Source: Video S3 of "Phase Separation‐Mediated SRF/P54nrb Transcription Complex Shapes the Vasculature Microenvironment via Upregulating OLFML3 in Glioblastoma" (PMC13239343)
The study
The authors ask how SRF and P54nrb work together in glioblastoma cells and affect tumour blood vessels. They express fluorescently tagged versions of both proteins in cultured human cells and film the nuclear puncta.

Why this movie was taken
It probably belongs to the fluorescence recovery after photobleaching (FRAP) tests of puncta in live cells, most likely 293T cells co-transfected with EGFP-SRF and mCherry-P54nrb. Green is most likely EGFP-SRF; no red channel is seen in the two frames checked. Single panel, strongly magnified. Scale bar 0.5 µm. The printed clock runs from 0:00:00.000 to 0:02:06.291 over 100 frames, some of them repeats. The moment and area of any bleaching are not marked.

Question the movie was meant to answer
How do the brightness, shape and position of the green signal behave over time, particularly after any photobleaching?

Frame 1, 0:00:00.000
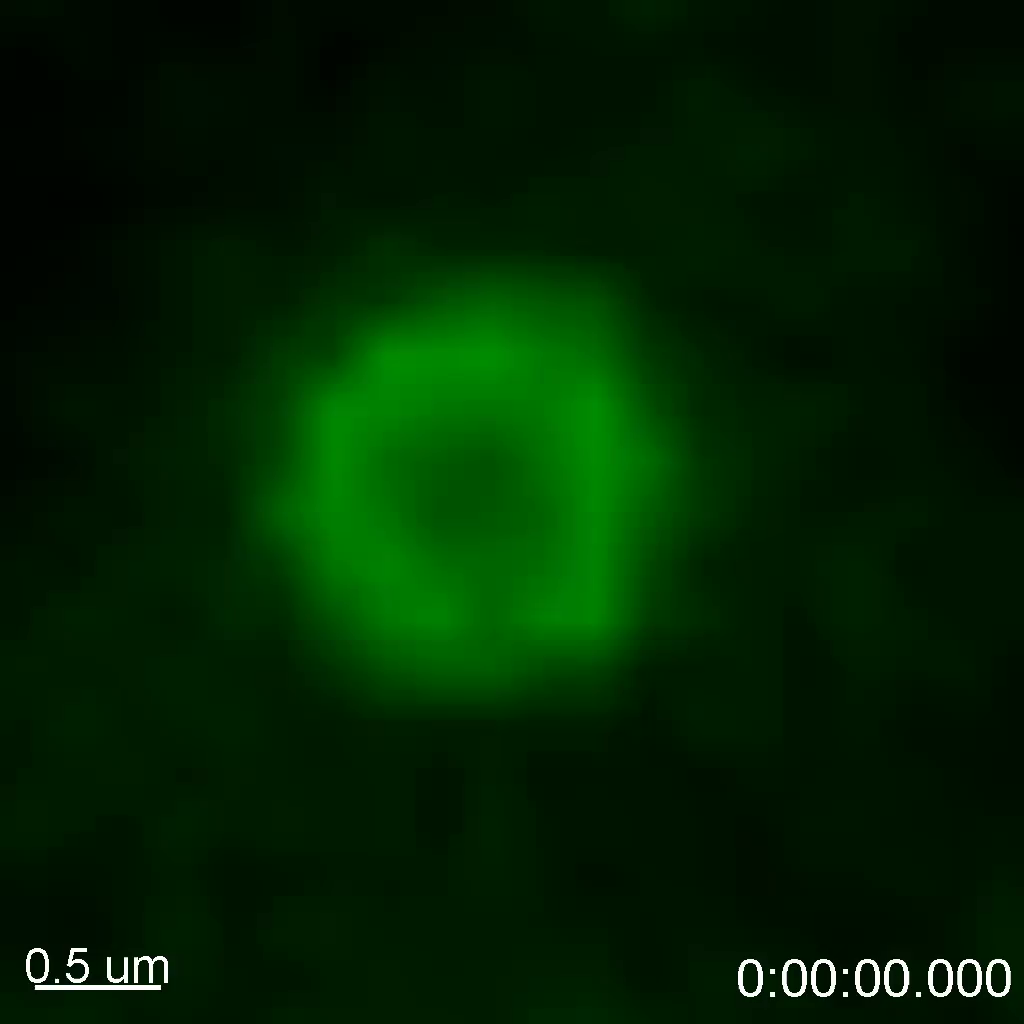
The puncta in this experiment are nuclear assemblies that concentrate SRF, a MADS-box transcription factor that binds CArG-box DNA as a dimer. Its partner P54nrb (NONO) is an RNA- and DNA-binding protein best known from paraspeckles. In other condensates of this kind, many weak contacts, often through disordered regions, hold proteins at high local concentration while single molecules still exchange with the nucleoplasm. If this is the FRAP test, it asks whether EGFP-SRF is mobile: bleached molecules stay dark, so returning signal would report unbleached SRF moving in from outside or redistributing within the punctum.

At the start, EGFP-SRF, the probable label, is strongly enriched in one rounded body about 1.5 µm across, with only faint signal in the surrounding nucleoplasm. SRF is not spread evenly through it: a brighter, slightly uneven shell, weakest on one side, surrounds a dimmer core that still holds signal above the surroundings. The core may be filled by something that partly excludes SRF, perhaps P54nrb, RNA or chromatin, or the body may be a hollow condensate, as overexpressed proteins sometimes form. A bleach centred on the punctum before this frame could also leave a dim middle. Later filling of the core would favour bleaching; a lasting ring would favour real shell-like organization.

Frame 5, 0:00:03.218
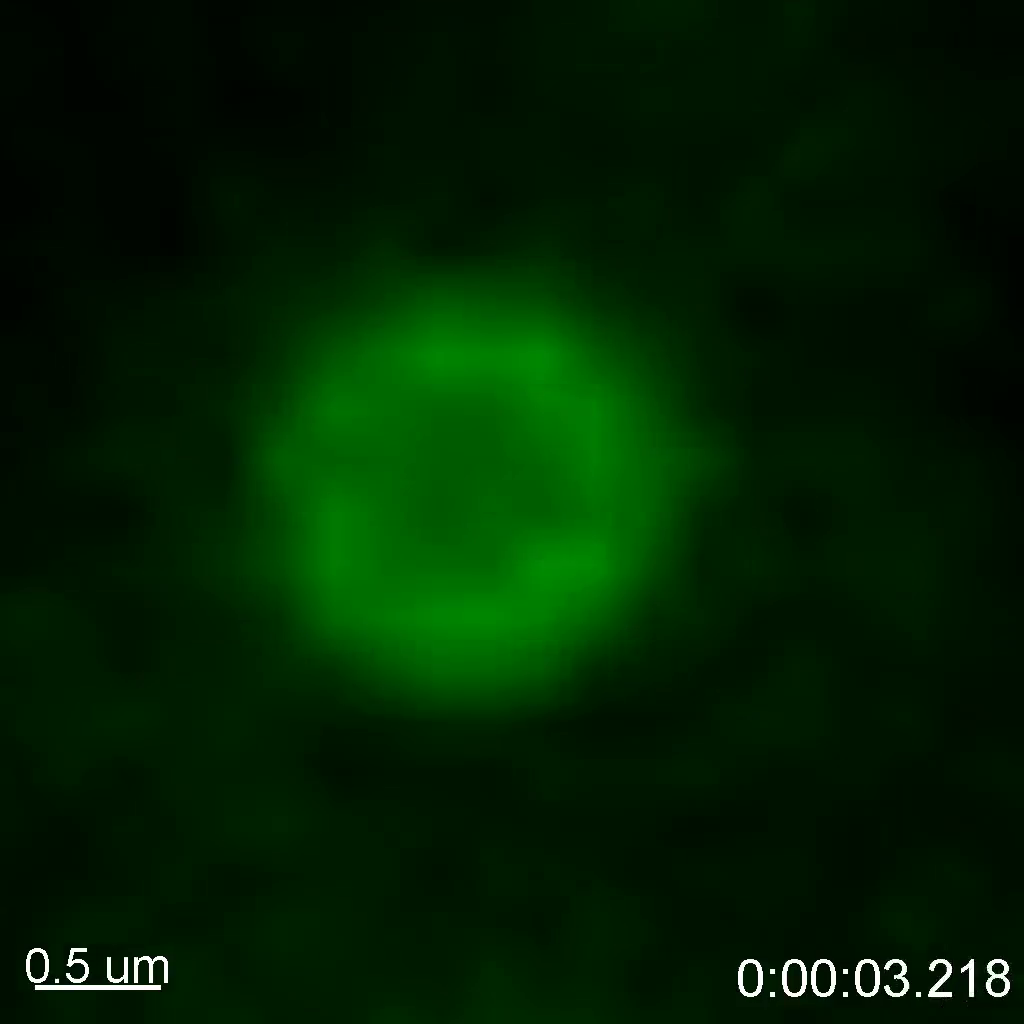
The punctum keeps its shell-like organization over these three seconds: EGFP-SRF, the probable label, stays enriched around a dimmer core, with no abrupt loss of signal that would mark a bleach. The core becomes slightly less distinct by 1.6 s, rising from about 70% to 80% of the shell's brightness, and then holds that level. A change this small may be flicker or a slight focus shift, and it stops well short of filling. If SRF diffused freely through the body, a bleached centre this small would probably fill within seconds. The lasting ring therefore leans toward real structure, although slow exchange after an earlier bleach could still explain it.

Within the shell, SRF-rich patches do not stay put. The side that was weakest at the start is now among the brightest, so that gap was not a fixed feature. SRF may be redistributing along the shell, or the body may be turning or shifting through focus; noise in so few pixels could contribute. The punctum's size and position barely change, suggesting that the assembly itself is stable and confined on this timescale.

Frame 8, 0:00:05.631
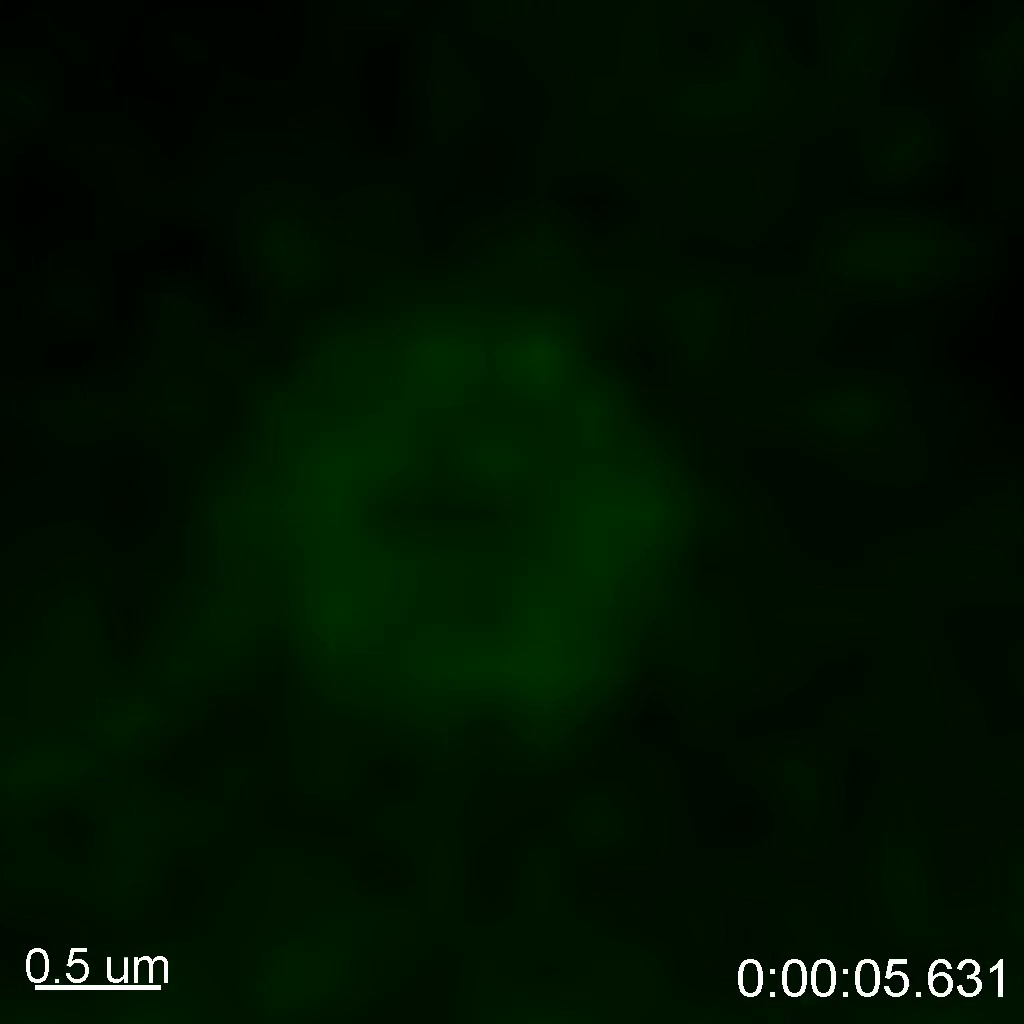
The punctum has abruptly lost about three quarters of its EGFP-SRF fluorescence above the nucleoplasm, almost certainly because a laser pulse bleached the tag, which supports the FRAP reading. The drop falls between 3.2 and 5.6 s; the image is identical until 4.8 s, a held frame, so it cannot time the loss more finely. Dissolution or a focus jump is less likely, since a faint ring persists at about the same place and size. The SRF molecules are probably still there but dark, with the residual glow coming from unbleached SRF or some that has already entered.

The shell and core dimmed by the same proportion, so this looks like a whole-body bleach. The nucleoplasm in view also lost roughly a third of its signal, out to about 2 µm from the body, so the pulse or the passage of mobile SRF through it probably darkened part of the surrounding pool as well. Recovery would then depend mainly on unbleached SRF arriving from farther away in the nucleus. The ring clearly preceded this pulse, which weakens the earlier suggestion that a central bleach created it and favours genuine shell-like organization.

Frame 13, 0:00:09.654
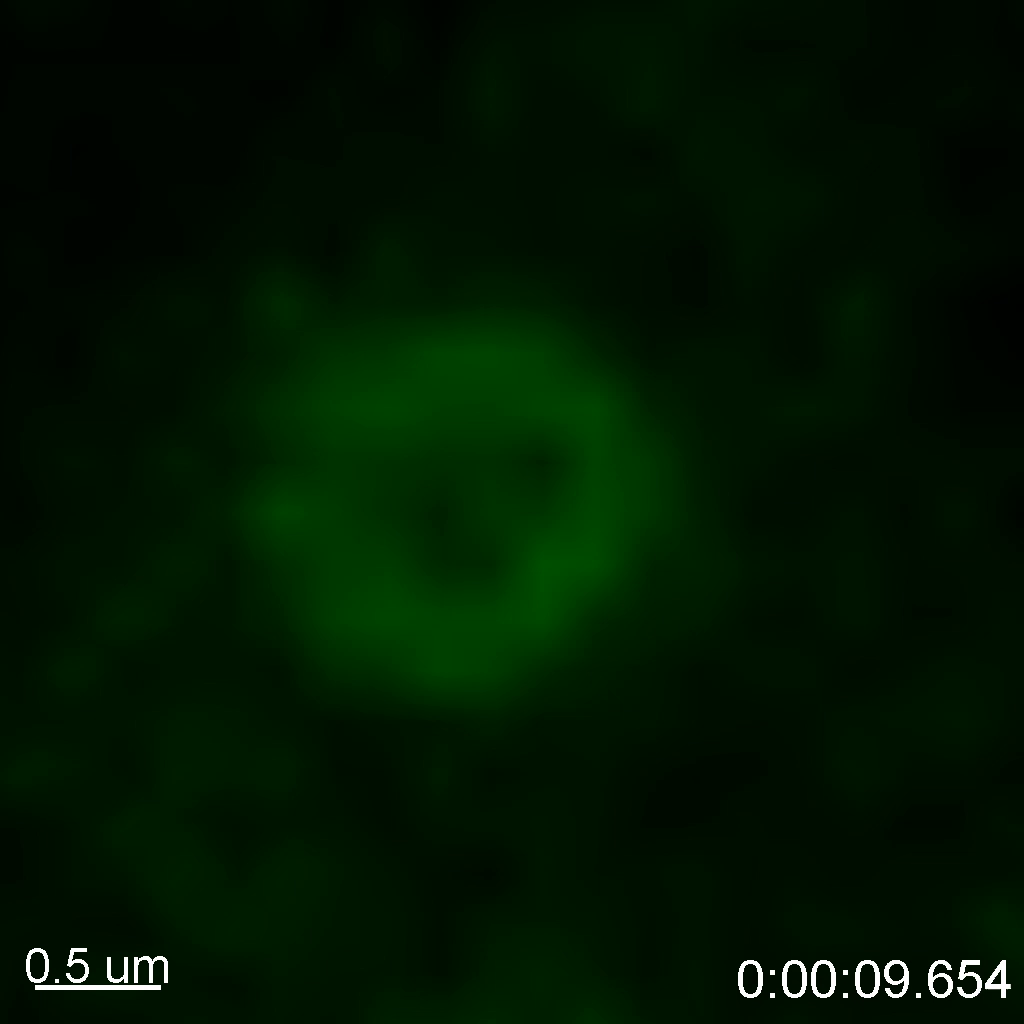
Fluorescent EGFP-SRF, the probable label, is returning to the punctum within seconds of the bleach, so at least part of the SRF is mobile. The signal has risen by 7.2 s and climbs steadily; by 9.7 s the body has regained roughly a quarter of what it lost. Because the whole body was dimmed, reshuffling inside it cannot explain the rise. Bright SRF is probably arriving from the nucleoplasm as bleached molecules leave, which would also explain why the punctum keeps its size while brightening. The surrounding nucleoplasm brightens slightly too, as expected if SRF is entering the darkened region from farther off. Tagged GFP can also recover spontaneously from a dark state over seconds (PMC4169462), so some of this early gain may not be exchange.

SRF returns to the shell on all sides and also to the core, which regains a similar or slightly smaller share of its loss and so stays dimmer. The dark clefts seen near 8 s do not last and may be noise. The ring's return after bleaching further supports real shell-like organization: the shell probably holds most SRF-binding partners or sites, whereas the core retains less SRF.

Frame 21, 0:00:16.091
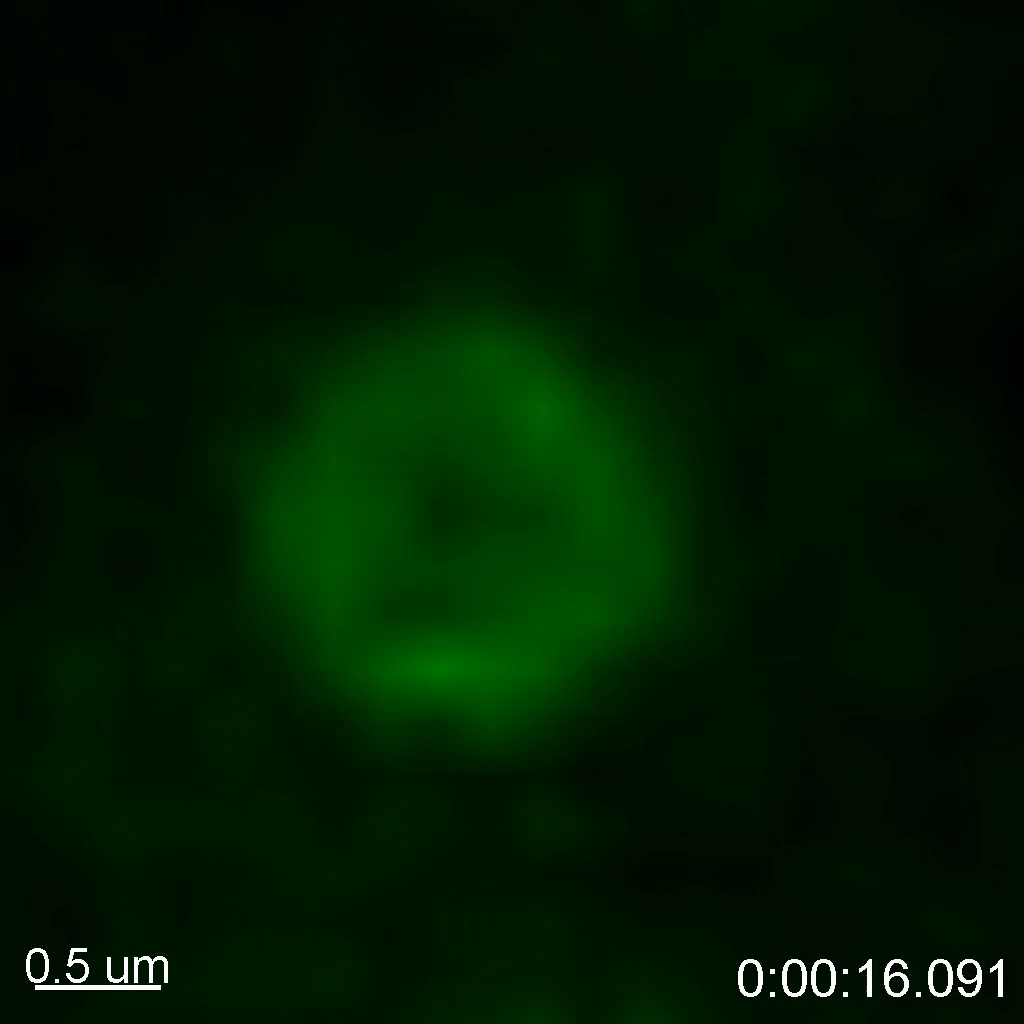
EGFP-SRF, the probable label, keeps returning to the punctum: about ten seconds after the bleach, it has regained roughly half of what it lost, and the shell is brighter all round than at 9.7 s. The gain is gradual, with no sudden step. A rise this prolonged makes real exchange with the nucleoplasm more likely, since reversible dark-state recovery would probably contribute mostly early on. Freely diffusing SRF should cross a body this size in well under a second, so something probably slows refilling: SRF binding inside the punctum, a barrier at its surface, or the partly bleached nucleoplasmic pool nearby.

The core brightens almost in proportion to the shell but stays dimmer throughout, clearest near 15.3 s. SRF is therefore reaching the core as well, and incoming molecules rebuild the earlier distribution rather than evening out. Small bright patches mostly change place from one moment to the next, so they do not identify fixed entry sites. The punctum keeps its size and shifts by only about 0.1 µm, consistent with molecules turning over within a lasting assembly.

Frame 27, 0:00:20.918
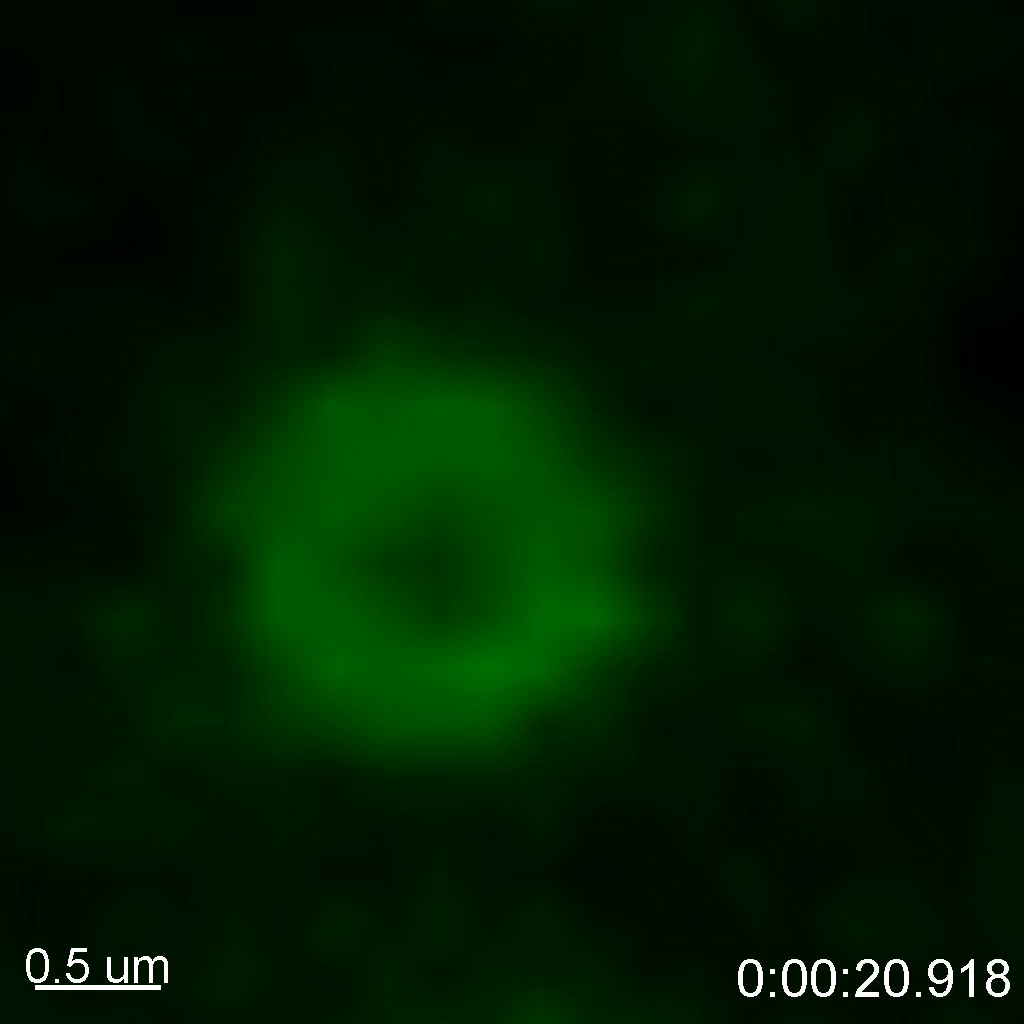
The punctum is still regaining EGFP-SRF, the probable label, about 15 s after the bleach, but this interval adds only a modest gain, about 14% in the shell. The shell ends somewhat brighter and more even around its circumference, while the core stays clearly dim. Slowing is expected as bright SRF arriving comes closer to balancing bright SRF leaving, or as the small unbleached nucleoplasmic pool runs down; flicker between images is too large to call a plateau.

The core stays at about 70% of the shell's signal while both brighten, so they refill nearly together. Slow inward diffusion should instead let the core catch up visibly, and the same ring existed before the pulse, so lower SRF capacity in the core remains the better explanation.

The body drifts by about 0.2 µm, most of it between the last two time points, without a clear change in size. This could be jostling within chromatin, nuclear drift or a small stage shift, and does not establish directed movement.

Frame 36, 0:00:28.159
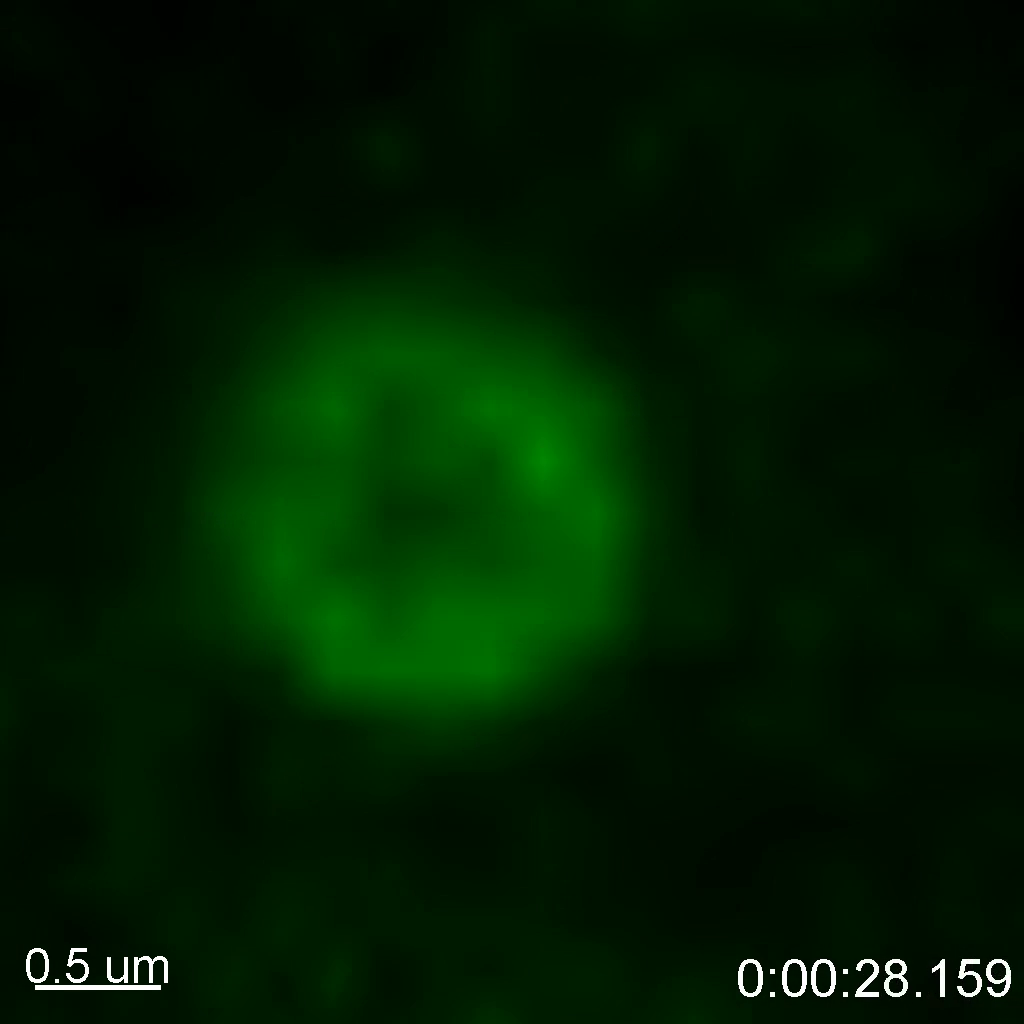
The punctum gains only a little more EGFP-SRF, the probable label, between about 15 and 23 s after the bleach, so net refilling is now slow. The shell ends slightly brighter, but by little more than the flicker between images, and about 70% of the lost signal is back. Bright SRF may be entering only slightly faster than it leaves, with tightly held bleached molecules or a depleted nucleoplasmic pool limiting further recovery; this movie cannot yet separate these.

The core remains dimmer, though its outline changes, which further supports poor SRF retention there over slow filling. Small bright spots in the shell do not persist in one place, so stable SRF clusters are not evident, although one flank is slightly dimmer on average.

The body is still about 1.5–1.6 µm across. It wanders in small steps of up to 0.1 µm and ends about 0.17 µm away, back toward where it was about ten seconds earlier. In another movie from this paper, similar puncta jostle individually by about 0.1 µm over 11 s while the group as a whole shifts much less, so local jostling in the nucleoplasm is a reasonable explanation here, though nuclear or stage movement cannot be excluded.

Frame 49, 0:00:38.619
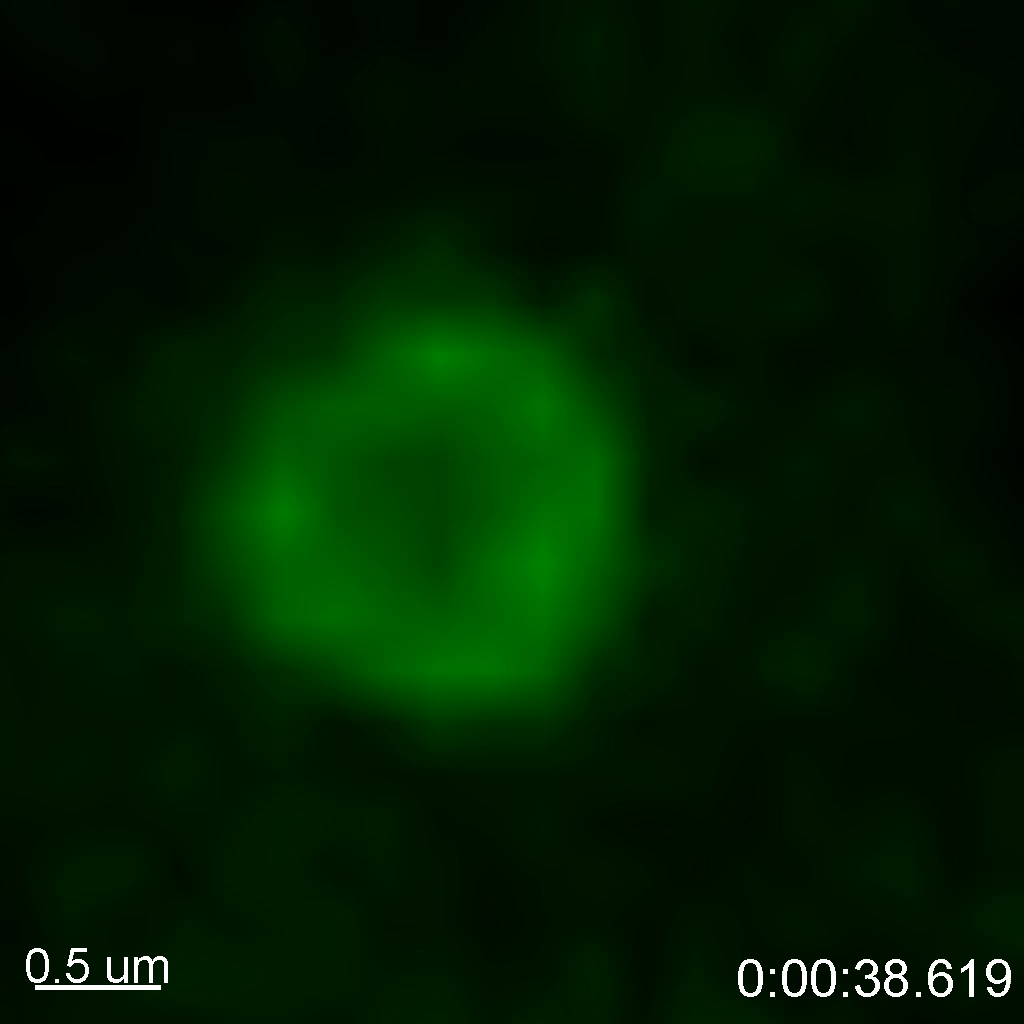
The punctum approaches a steady state in visible EGFP-SRF, the probable label, about 23 to 34 s after the bleach. Averaged over the flicker, the shell still gains about 5% and ends near the level where net refilling stops; about three quarters of the lost signal has returned. A near-plateau does not mean SRF has stopped moving: bright molecules may still enter and leave at nearly equal rates. Imaging itself may also bleach some EGFP and hide a small continuing gain.

The core is still dimmer than the shell half a minute after the pulse. It has brightened in step with the shell, to a similar fraction of its own starting level, so SRF also exchanges there and the core simply holds less of it. That further supports poor retention or partial exclusion rather than a core not yet reached. Small bright patches come and go, but the shell keeps a weak broad bias, with one flank about 10% below its average, so SRF may not be spread quite evenly around it.

The body wanders by roughly 0.15 µm and returns near its starting place, so there is no sustained directed travel. Jostling within chromatin or small nuclear or stage movements could produce this.

